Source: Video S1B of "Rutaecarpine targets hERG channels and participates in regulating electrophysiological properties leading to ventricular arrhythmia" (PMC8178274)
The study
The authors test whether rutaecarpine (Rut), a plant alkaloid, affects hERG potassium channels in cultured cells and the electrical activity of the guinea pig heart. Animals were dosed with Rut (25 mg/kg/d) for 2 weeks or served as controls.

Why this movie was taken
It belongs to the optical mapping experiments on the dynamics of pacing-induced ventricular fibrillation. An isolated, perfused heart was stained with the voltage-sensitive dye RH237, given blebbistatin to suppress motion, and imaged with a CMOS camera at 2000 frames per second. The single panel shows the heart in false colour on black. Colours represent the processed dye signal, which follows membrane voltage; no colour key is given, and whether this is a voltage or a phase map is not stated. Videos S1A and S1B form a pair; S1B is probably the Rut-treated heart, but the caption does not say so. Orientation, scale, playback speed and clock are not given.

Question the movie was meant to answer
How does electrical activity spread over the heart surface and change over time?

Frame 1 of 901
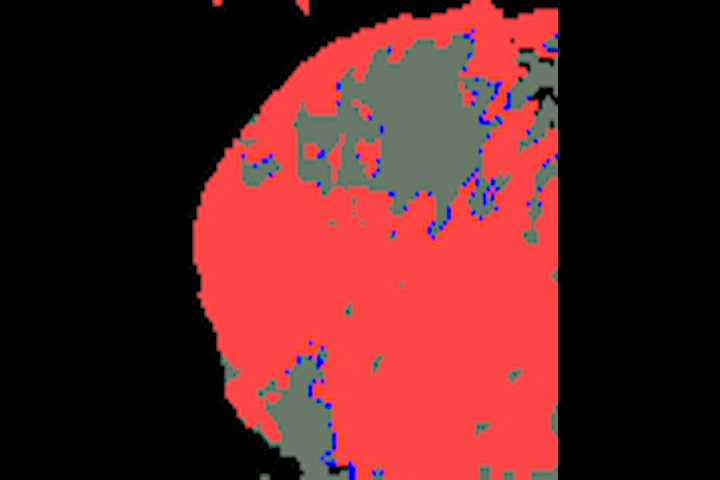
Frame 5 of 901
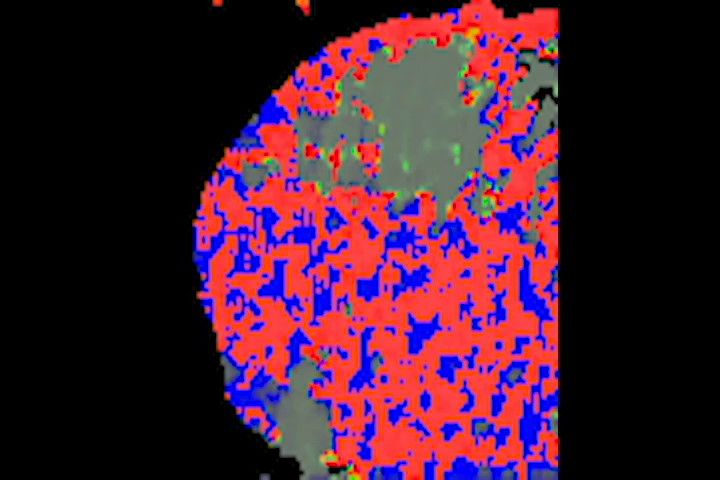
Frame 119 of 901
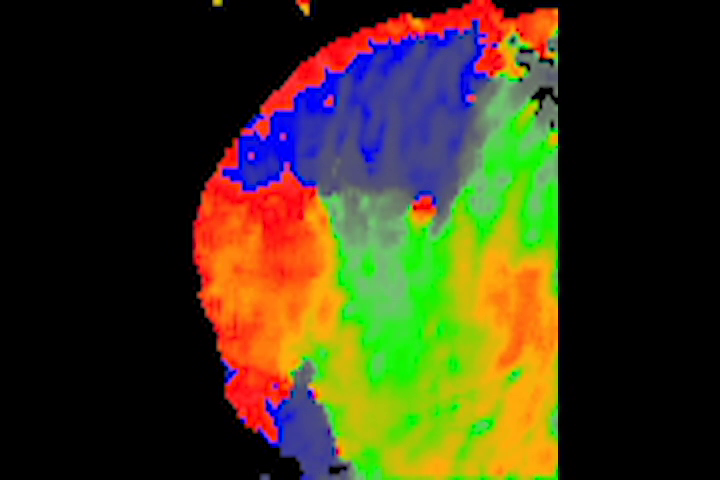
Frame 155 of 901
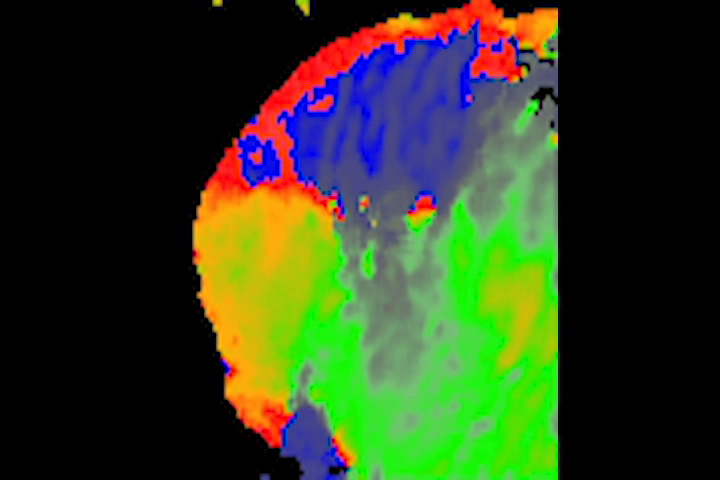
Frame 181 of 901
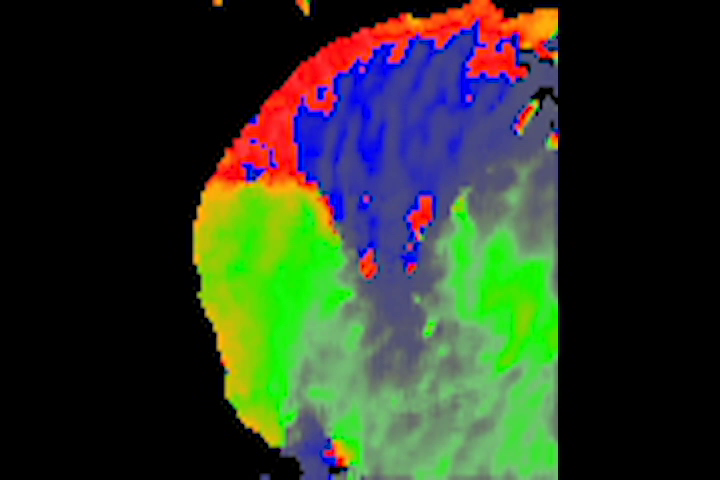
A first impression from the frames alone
One small fixed site is out of step in every cycle and seems to anchor the recurring phase convergence. Seen: about the same spot is an isolated odd island at frame 1, a small ring with a phase-advanced centre at 52-129, a patch held late while its neighbours restart at 309-386, a small ring again at 412-471, a larger late patch beside a convergence at 592-772, a heart-shaped advanced spot at 772-823, and part of an enlarging late patch at 849-901. The late patch is larger in the third pass than in the second. Inference: a fixed local heterogeneity, such as altered coupling, long refractoriness, a vessel or fat, could delay this site and pin a wave, with growing influence as the episode goes on. Pinning of re-entry to heterogeneities is known from other work. The notes describe the convergence from frame 595 but do not link it to the earlier ring, held patch or frame-1 island.

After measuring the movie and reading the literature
Recurring odd heart spot, not shown to anchor
In a map of one fibrillating guinea pig heart, a small spot falls out of step with its neighbours at the same place on every pass, but it runs ahead as well as behind, the swirl near it comes and goes and is strongest beside it, and the movie cannot show whether the cause is the tissue or the way the map was made.

The test that would settle this, local signal strength and raw traces, cannot be run: the movie is a phase map, matching the -pi to +pi bar of Fig 7C. What follows concerns one heart and about three beats.

The patch is real and stays put. It is out of step in 3 of 3 complete passes and in the partial fourth. Early ring, held patches and late 'heart' share pixels: overlap of the two held patches is 0.64, and the odd state is 2.8 to 7 times commoner inside than around. The frame-1 island deserves little weight, because the opening frames are unreliable. The second complete hold lasts 142-178 file frames against 74-80 at every threshold tried. That is one comparison, not a trend.

'Delayed' is too simple. The patch leads its rotating neighbours for most of pass 1, does both in pass 2, and mostly lags in pass 3; no fixed delay improves the match. It completes about 1.6 cycles where neighbours complete 2.8, and at the end of pass 3 its pixels leave the hold in opposite directions.

'Anchors the convergence' is only partly supported. A loop around the patch carries net rotation of one sign in 3 of 4 passes, more often than 98% of places tested. But it is charged a third of the time, briefly reversed in pass 1, hardly ever charged on a tight loop, and strongest 12-16 pixels west. This is not a rotor pinned on the patch.

Two accounts remain. One (about 50%) is a border effect between tissue that cycles and tissue that only swings in the display. Singularities gather near such edges in both movies, 3.3-fold in the control but only 1.5-fold here, and that test is partly circular. The hub lies on such an edge; the patch itself is 12 pixels off it under the strict cut, which speaks against this account. The other (about 35%) is genuine dropped beats at a weak spot, which fits the fixed place, lost cycles and longer hold, but not the leads. A vessel, fat or poor coupling is untested.

The paper counts singularities and marks many in Fig 7C, one perhaps near here, but I found no mention of the site. Singularities collecting on persistent phase discontinuities are known from rabbit hearts, and false ones at borders are documented. What is left is a single example and a caution about counting singularities in such maps.

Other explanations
1) Local block or dropped beats at a real weak spot (vessel, fat, poor coupling, long refractoriness), about 35%. For: fixed place (IoU 0.64), fewer cycles than its surround, hold longer in pass 3 at all 4 thresholds, same charge sign in 3 of 4 passes, and the site sits off the strict border. Against: leads as well as lags, best fixed delay 0; other fixed discrepant spots recur, near (33,86) and (174,92). No vessel or fat evidence. 2) A rotor pinned on the site, about 8%. For: +1 in 3 of 4 passes, 98.5th percentile. Against: charged a third of the time, -1 in pass 1, 5% on a tight loop, hub off-site, often paired +1/-1 at the patch ends. 3) Noise, colour wrap or compression alone, about 5%. The red/blue edge is a wrap and exaggerates contrast, but the patch also shows in green/grey frames. The remaining 2% is other.

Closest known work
Nearest: PMC8494009 (opened), rabbit ventricular tachycardia: nearly all singularities lie on phase defect lines, jump along them, and the lines outlast them. Same: convergence collecting on a persistent phase discontinuity. Left as new: only a single guinea pig VF example with a small fixed patch that both leads and lags and whose second complete hold is longer. PMC13705599 (opened): phase defects at block or structural borders give false singularities, including rat VF. PMC6319787 (opened): simulated rotor anchoring at fibrosis, and cites rotors anchoring on small arteries; differs in sustained rotors and known scar. PMC9981424 (opened): guinea pig hearts under the IKr blocker E-4031 show localized block leading to reentry; no fixed small anchor in passages read. PMC8178274 (opened): source.

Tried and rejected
Single fixed delay: best lag 0. Two-neighbour blending: little gain. Different pixels at different times: rejected by overlap. Threshold artefact in patch growth: duration holds at 4 of 4 thresholds, area at 11 of 12 comparisons. Uniqueness: not unique as a discrepant spot, though two or three others have little net charge, 1-4% at (33,86), (168,93), (90,76) and 14% at (120,101). First charge detector also caught opposite-sign pairs, which inflate the counts and the border enrichment; net-charge loops used for the site. Registration to Fig 7C: figure files not in sandbox. Amplitude: not recoverable.

